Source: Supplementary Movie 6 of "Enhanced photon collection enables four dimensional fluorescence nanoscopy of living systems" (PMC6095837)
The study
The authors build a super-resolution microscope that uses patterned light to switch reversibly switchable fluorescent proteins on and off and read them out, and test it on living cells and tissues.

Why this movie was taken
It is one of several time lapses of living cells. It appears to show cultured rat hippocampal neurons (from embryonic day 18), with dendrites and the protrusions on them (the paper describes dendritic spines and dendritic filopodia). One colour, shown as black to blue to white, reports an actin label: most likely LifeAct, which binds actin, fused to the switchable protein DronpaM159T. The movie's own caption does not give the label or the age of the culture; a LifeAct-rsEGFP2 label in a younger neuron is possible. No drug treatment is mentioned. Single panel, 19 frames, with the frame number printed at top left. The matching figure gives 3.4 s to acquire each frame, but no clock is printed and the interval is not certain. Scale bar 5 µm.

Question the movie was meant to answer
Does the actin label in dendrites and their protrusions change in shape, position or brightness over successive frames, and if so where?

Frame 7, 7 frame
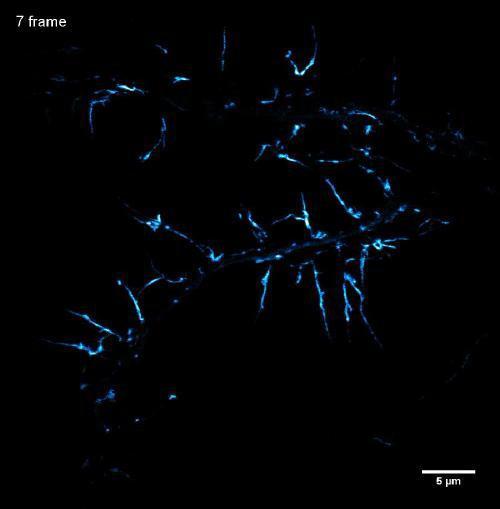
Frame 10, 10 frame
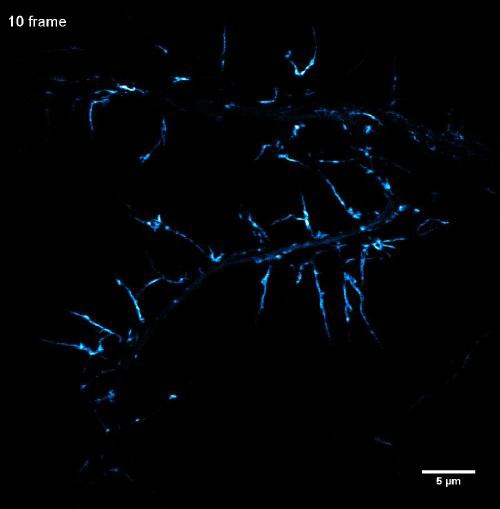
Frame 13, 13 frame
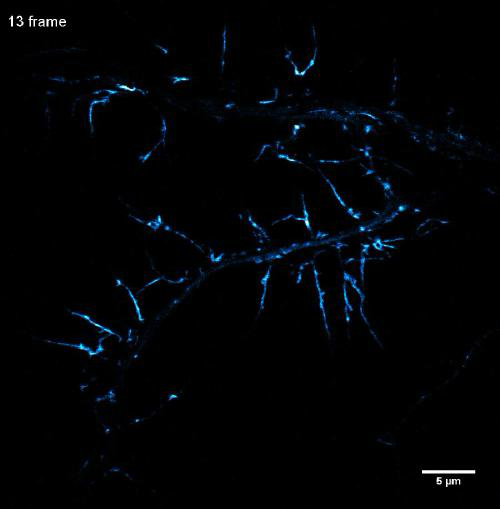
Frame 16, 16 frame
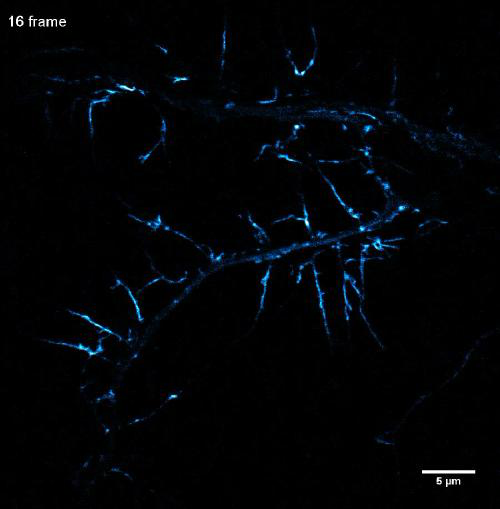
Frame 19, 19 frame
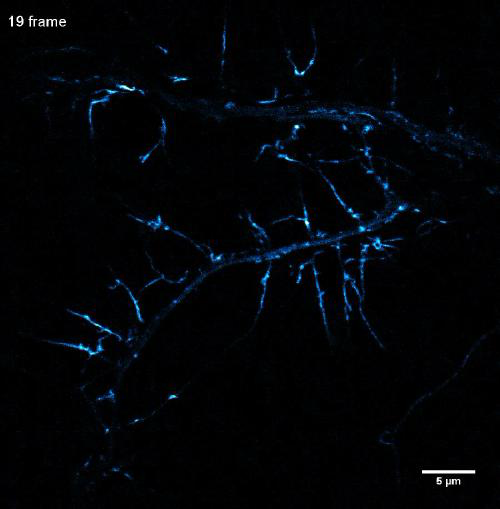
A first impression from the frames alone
A filopodium swells at its tip, puts out a side branch from that point, and the branch stops growing and persists. Seen: the tip thickens around frames 12-13. A spur then lengthens stepwise to about 1.3 µm by frame 17 and holds to frame 19, while the parent core and neighbouring filopodia stay in place. Known: in other neurons dendritic filopodia can carry Arp2/3 along their length and at the tip. Inference: the swelling may be a branched-actin focus that seeds a new protrusion and is followed by a stop signal or contact. This is the clearest swell, extend, stop sequence in the movie. A branch swinging into the focal plane is the main alternative.

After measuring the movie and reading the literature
Actin knob on a filopodium sprouts side arm
In one of 83 bright actin spots followed in one neuron movie, the spot brightened, put out a side arm about one micrometre long and then dimmed, an event the original paper already shows and calls a spine turning cup-shaped.

A dendritic filopodium in the lower left carries a bright actin knob. The first reader saw it swell, send out a side branch, and the branch stop and persist. The arm is there; the swelling is mainly a brightening with a short lead; the stop is not shown.

The tests that would settle the cause could not be run: there is no z-stack, membrane marker or Arp2/3 label. One test came out against a general rule. Of 83 actin spots in the movie, 15 brighten by at least a fifth, six of them as much as this one or more, but none of the other 14 gains as much new signal around it. Brightening alone therefore does not predict an arm. The target is still unusual: it alone rises and then falls back, and it has the most new signal around it, though by a small margin.

In this one event the knob gains about a third in signal relative to its parent over frames 10-14. An arm begins at frames 11-12, reaches 0.7 µm at frame 15 and about 1.1 µm at frame 17, with an advancing front. The lead is only one or two frames, and the knob measurement includes the arm's base. The knob then dims while knob and arm together stay above the start. Drift is negligible. Late rises in background are too small to explain the arm. The arm is followed for just three frames after it reaches length. A faint thread beyond the knob suggests it may not be the true tip.

This is the event the paper chose to show. Figure 4d presents the filopodium at 10 s, 2 min and 2 min 30 s, and the legend describes a spine head enlarging into a cup. The cup stage is brief; the last panel shows a slender arm. The difference is one of reading.

The nearest published sequence is in worm dendrites, where LifeAct-rich swellings precede filopodia by 1-2 minutes. A second filopodial extension from Arp2/3-containing tips is known in COS7 cells, and micrometre-long protrusions from spine heads in stimulated hippocampal cultures. Movie 7 gives a partial likeness: an arm already present lengthens as its bright head dims.

I judge real outgrowth from the knob most likely (about 70%). An existing arm tilting into the thin optical section, about 316 nm, is the main rival (about 22%). A branched-actin seed, a stop signal and contact are all untested. What is left as new is a measured time course for one already published event.

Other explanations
1. An existing arm tilts or settles into the focal plane, about 22%. For: a single plane with thin sectioning (about 316 nm axial width); shaft and other faint structures emerge late; a rigid arm tilting from its base would also appear base-first. Against: the knob and parent stay in place, and knob signal rises then falls.
2. Bleach correction or compression reveals an arm that was already there, about 3%. For: background and dim structures rise from about f14, and dim early blocks are coded black. Against: the front starts by f11-12, the arm gains about tenfold or more against a much smaller absolute rise in the control box, and length is scored relative to parent core. This rival stays strong for the faint upper thread.
3. Other movement, such as a neighbouring process sliding past, about 5%. Not testable without a membrane marker.
Naming rival, compatible with outgrowth: the authors' cup-shaped spine. For: a two-horned stage at f13-15 and the legend. Against: by f16-19 one horn is a slender arm about 1.1 µm long, as the 2'30'' panel shows.
Mechanism rival: existing actin moves from knob to arm. Knob dimming fits, but total signal rises, so this alone is not enough; normalisation limits that test.

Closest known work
Nearest event: PMC6095837 (source; passages and Fig. 4 opened): the same event, read as a cup-shaped spine head, arm not measured.
Nearest sequence: PMC8290545 (passages opened): C. elegans PVD dendrites form LifeAct-rich swellings 1-2 min before filopodia sprout, with 'rapid growth and pause'; WAVE complex for swelling, Ena/VASP for outgrowth. Same order; differs in organism and in arising on dendrites, not on a filopodium.
PMC5651867 (passages opened): COS7, Arp2/3 and integrin at a filopodium tip from which a second extension starts in a new direction; myosin X overexpressed.
PMC3656002 (passages opened): spine head protrusions in hippocampal culture, mean 1.30 µm; appear 20-40 min after chemical LTP, rare without it.
PMC9998662 (passages opened): Arp2/3 along and at tips of dendritic filopodia; EVL drives tip protrusion.
PMC3788765 (passages opened): dendritic filopodia dynamics and contacts; no tip branching in the passages read.
Left as new: only the measured time course (arm length, knob rise and fall) of an event already published as pictures.

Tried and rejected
First length script took the first point below a fixed threshold and wrongly reported shortening after f15 because the arm is beaded; replaced by the farthest point above a fraction of parent core. Drift rejected as a cause. Specificity test over 83 spots went against 'swelling seeds a branch' as a rule: 15 brighten, 1 has the arm; it supports only the target being unusual. Its ring measure also catches the emerging dendrite shaft, so ranks below the first are not branch counts, and the target is first by a small margin (34.1 against 30.5). Five active-looking sites viewed by eye showed no second clear arm of this size. Onset of the faint upper thread dropped as undecidable. Neighbour-tip lengths too jittery to use.

